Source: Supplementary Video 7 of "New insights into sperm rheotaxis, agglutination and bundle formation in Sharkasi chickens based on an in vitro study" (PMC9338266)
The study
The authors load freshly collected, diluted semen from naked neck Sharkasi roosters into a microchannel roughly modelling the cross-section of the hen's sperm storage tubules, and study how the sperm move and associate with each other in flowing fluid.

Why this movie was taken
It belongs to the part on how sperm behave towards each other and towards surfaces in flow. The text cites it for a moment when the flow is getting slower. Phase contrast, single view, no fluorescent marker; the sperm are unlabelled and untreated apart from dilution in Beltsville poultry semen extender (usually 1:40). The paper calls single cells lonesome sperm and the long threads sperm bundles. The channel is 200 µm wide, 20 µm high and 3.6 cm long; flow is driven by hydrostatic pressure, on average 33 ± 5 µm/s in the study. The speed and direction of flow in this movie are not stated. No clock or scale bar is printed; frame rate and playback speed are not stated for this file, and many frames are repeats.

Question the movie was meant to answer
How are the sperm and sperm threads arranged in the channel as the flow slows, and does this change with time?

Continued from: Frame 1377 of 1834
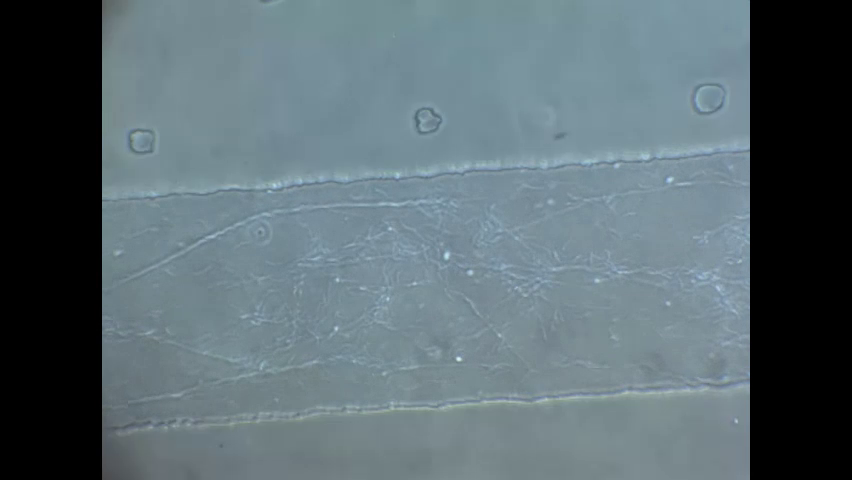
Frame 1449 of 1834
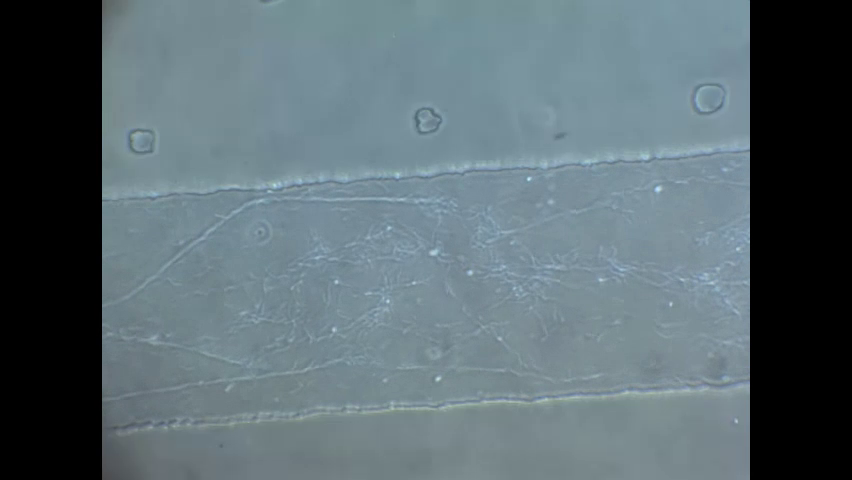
The upper bundle bends more tightly without coming apart. Progressively, its middle arches another 12 µm or so toward the upper wall while its far end sinks by a similar amount inward. The shallow curve becomes a sharper bend, and the tuft end stays anchored. Coherent flagellar pushing against resistance at both sides of the bend could do this, as could uneven drag. Flow is evidently not keeping the bundle straight.

Sperm also move their order toward the lower wall. The oblique thread to the mid-channel tuft stays continuous for a while, then frays into short filaments as a longer axial thread, roughly 150 µm or more, links up near that wall. The neighbouring thread becomes smoother, with its end about 6 µm farther off the wall. Shared cells are plausible, though I see no transfer.

Three bright bodies creep about 12 to 25 µm in the earlier direction, consistent with weak residual flow. Another, elongated at times, covers about 75 µm the same way beside the upper wall, so it is probably also swimming; no counter-moving body is clear.

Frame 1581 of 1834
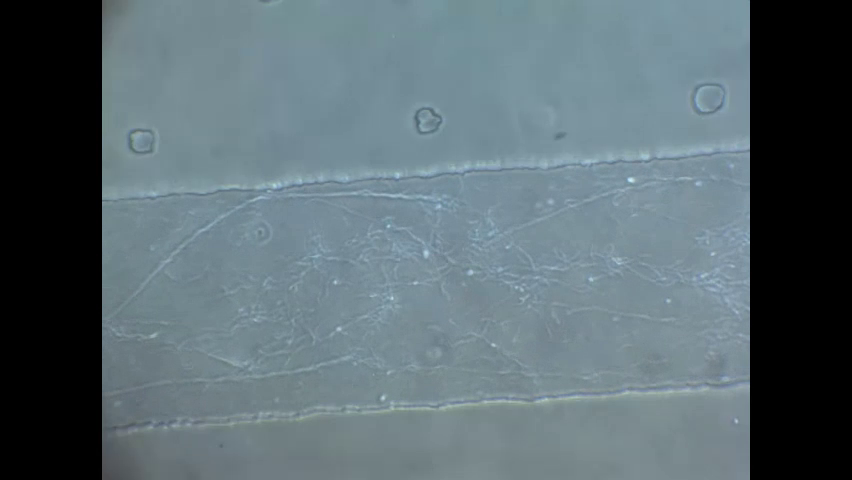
The sperm are again swapping alignments, losing order near the lower wall and gaining it beyond the tufts. The oblique thread briefly re-forms, reaching the lower-wall axial thread, then its outer end splays and the axial thread becomes faint and partly broken. Meanwhile a new thread, about 100 µm long, grows from loose filaments between a mid-channel tuft and the next tuft and persists. It points from its tuft against the drift, so drag alone did not draw it out; contact between neighbouring cells or upstream swimming could. The upper-wall arc becomes straighter and more continuous as its middle shifts about 10 µm toward that wall.

The upper bundle keeps its bend. Its crest edges a few micrometres closer to the upper wall, while its far end sinks roughly 12 µm inward, almost meeting splayed filaments. A thin strand appears beneath it, perhaps cells peeling away.

Bright bodies still move mainly in the earlier direction: about 25 µm along the arc, 50 µm steadily near the lower wall, and about 80 µm near the upper wall before one stops among the sperm at the upper bundle's tuft end. Weak residual flow fits, with swimming possibly adding to the fastest, and the tuft probably catches what reaches it.

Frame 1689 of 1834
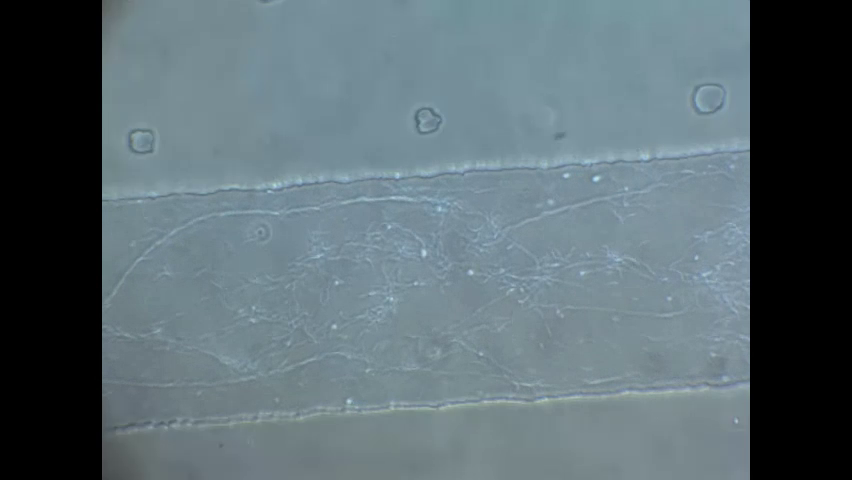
The upper bundle releases the tight bend it has held against the upper wall, and the bend travels along it, away from the anchored tuft. Progressively, the old crest leaves the wall by about 13 µm, while the far stretch rises some 15 to 20 µm and rounds into a new shoulder. The bend shifts in the drift direction, so weak drag could be pushing slack along the bundle; coordinated flagellar thrust could do the same. Late on, two pieces look briefly offset near the old crest, then line up again with a slight kink, which again suggests overlapping, sliding cells.

The sperm thread above the lower wall stays joined but becomes wavy, its tuft-side end arching inward. The thin strand beneath the upper bundle disappears, whereas the upper-wall arc fades, then becomes continuous again.

A bright body drifts steadily about 30 µm beside the lower wall. Near the upper wall, an apparently single body resolves into two, travelling roughly 30 and 55 µm the same way. Residual flow fits; different speeds may reflect depth or swimming.

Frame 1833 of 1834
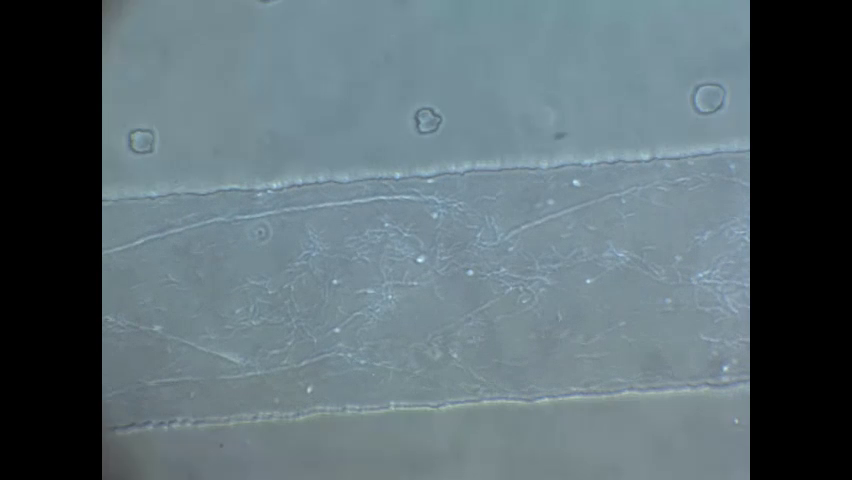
The upper bundle sheds its bend and ends nearly straight along the channel axis. The shoulder first travels outward by roughly 35 µm, steepening the far stretch. That stretch then swings up, reaching some 45 µm nearer the upper wall at the edge of view, while the tuft end stays anchored. This extends the bend's earlier travel away from the anchor and fits residual drag, though flagellar thrust could add to it.

The lower thread also loses its wave as the neighbouring oblique strand becomes straighter. Elsewhere joins fail: the thread reaching from the mid-channel tuft against the drift breaks early and vanishes, and the oblique filament reaching the lower wall fades later.

One bright body glides about 120 µm beside the upper wall in the drift direction, while its neighbour farther from that wall covers about 18 µm. Wall drag should slow passive bodies, so the faster one may be swimming, but the slower one could equally be close to the floor or ceiling of this shallow channel, or tethered. Another drifts about 34 µm near the lower wall.

Thus anchored tufts persist through the movie while bundles repeatedly bend, break and rejoin, without settling into one arrangement.

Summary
Rooster sperm, flagellated threadlike cells, form a changing network in the channel. Mid-channel tufts probably anchor to surfaces or to each other, while bundles many cells long extend from them or run near the walls. At frame 1 bundles lie along both walls. The lower one buckles and breaks by frame 177, then repeatedly re-forms as a peaked strand and fails near its crest (frames 373–1277), with only fragments there at the end. The upper bundle stays anchored at its tuft end, alternately bending and straightening. It parts at about frame 1241, rejoins by about 1325, bends tightly by frame 1449, then passes that bend away from the anchor and is nearly straight by frame 1833. Beyond the tufts, sperm build and rebuild an upper-wall arc, clear by about frame 321, broken by 401 and back by 457. Bright bodies mostly drift one way, and several stop where they meet tufts, but some move oppositely (frames 733–1349). Probably weak joins, flagellar thrust and residual drag together keep rearranging the cells; beating itself is not resolved.

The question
The movie answers this partly. Sperm occupy long, roughly axial bundles near the walls, splayed mid-channel tufts, and short filaments that are probably lonesome sperm (frame 1). The arrangement clearly changes: the lower-wall bundle breaks (frame 177), the peaked strand re-forms (frame 373), an oblique thread replaces it (frame 1377), and the upper bundle straightens again (frame 1833). The tufts stay in place, and I see no steady trend toward order or disorder. In other work, Sharkasi bundles run parallel in flow and link into nets in still fluid (PMC9640612); this scene has features of both. The link to slowing flow is not shown: the bodies that drift typically cover about 20–40 µm per 100 frames from start to end, without a clear decline, the time scale is unknown, and there is no steady-flow comparison. Changes in focus could explain some disappearances.

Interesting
First, the peaked strand fails repeatedly near the same crest and re-forms, and the upper bundle rejoins after parting. Joins may be reversible contacts, helped by the adhesive coat described on Sharkasi bundles (PMC9640612), or sliding overlaps. I am fairly confident about the recurrence, less about the mechanism; two differently dyed sperm populations filmed at high magnification could show whether cells slide, swap or refocus.

Second, the upper bundle's bend travels away from its anchored tuft (frames 1581–1833). Drag may push slack along it, or flagella may coordinate. The movement is clear, the cause uncertain; reversing the flow, or comparing motile with immobilised bundles, would separate these.

Third, some bright bodies move against the main drift. One runs about 175 µm along the upper wall (frames 957–1061); another can be followed for about 500 µm, first along the lower thread, then on and off the lower wall (frames 841–1349), past bodies drifting the other way. They could be upstream swimmers that use walls and threads as guides. I am confident of the opposing motion, but not that they are sperm: they look compact, a few micrometres across, and only some bodies in the movie trail a filament. Tracer beads, a DNA stain and fast imaging of tails would test swimming against local return currents.

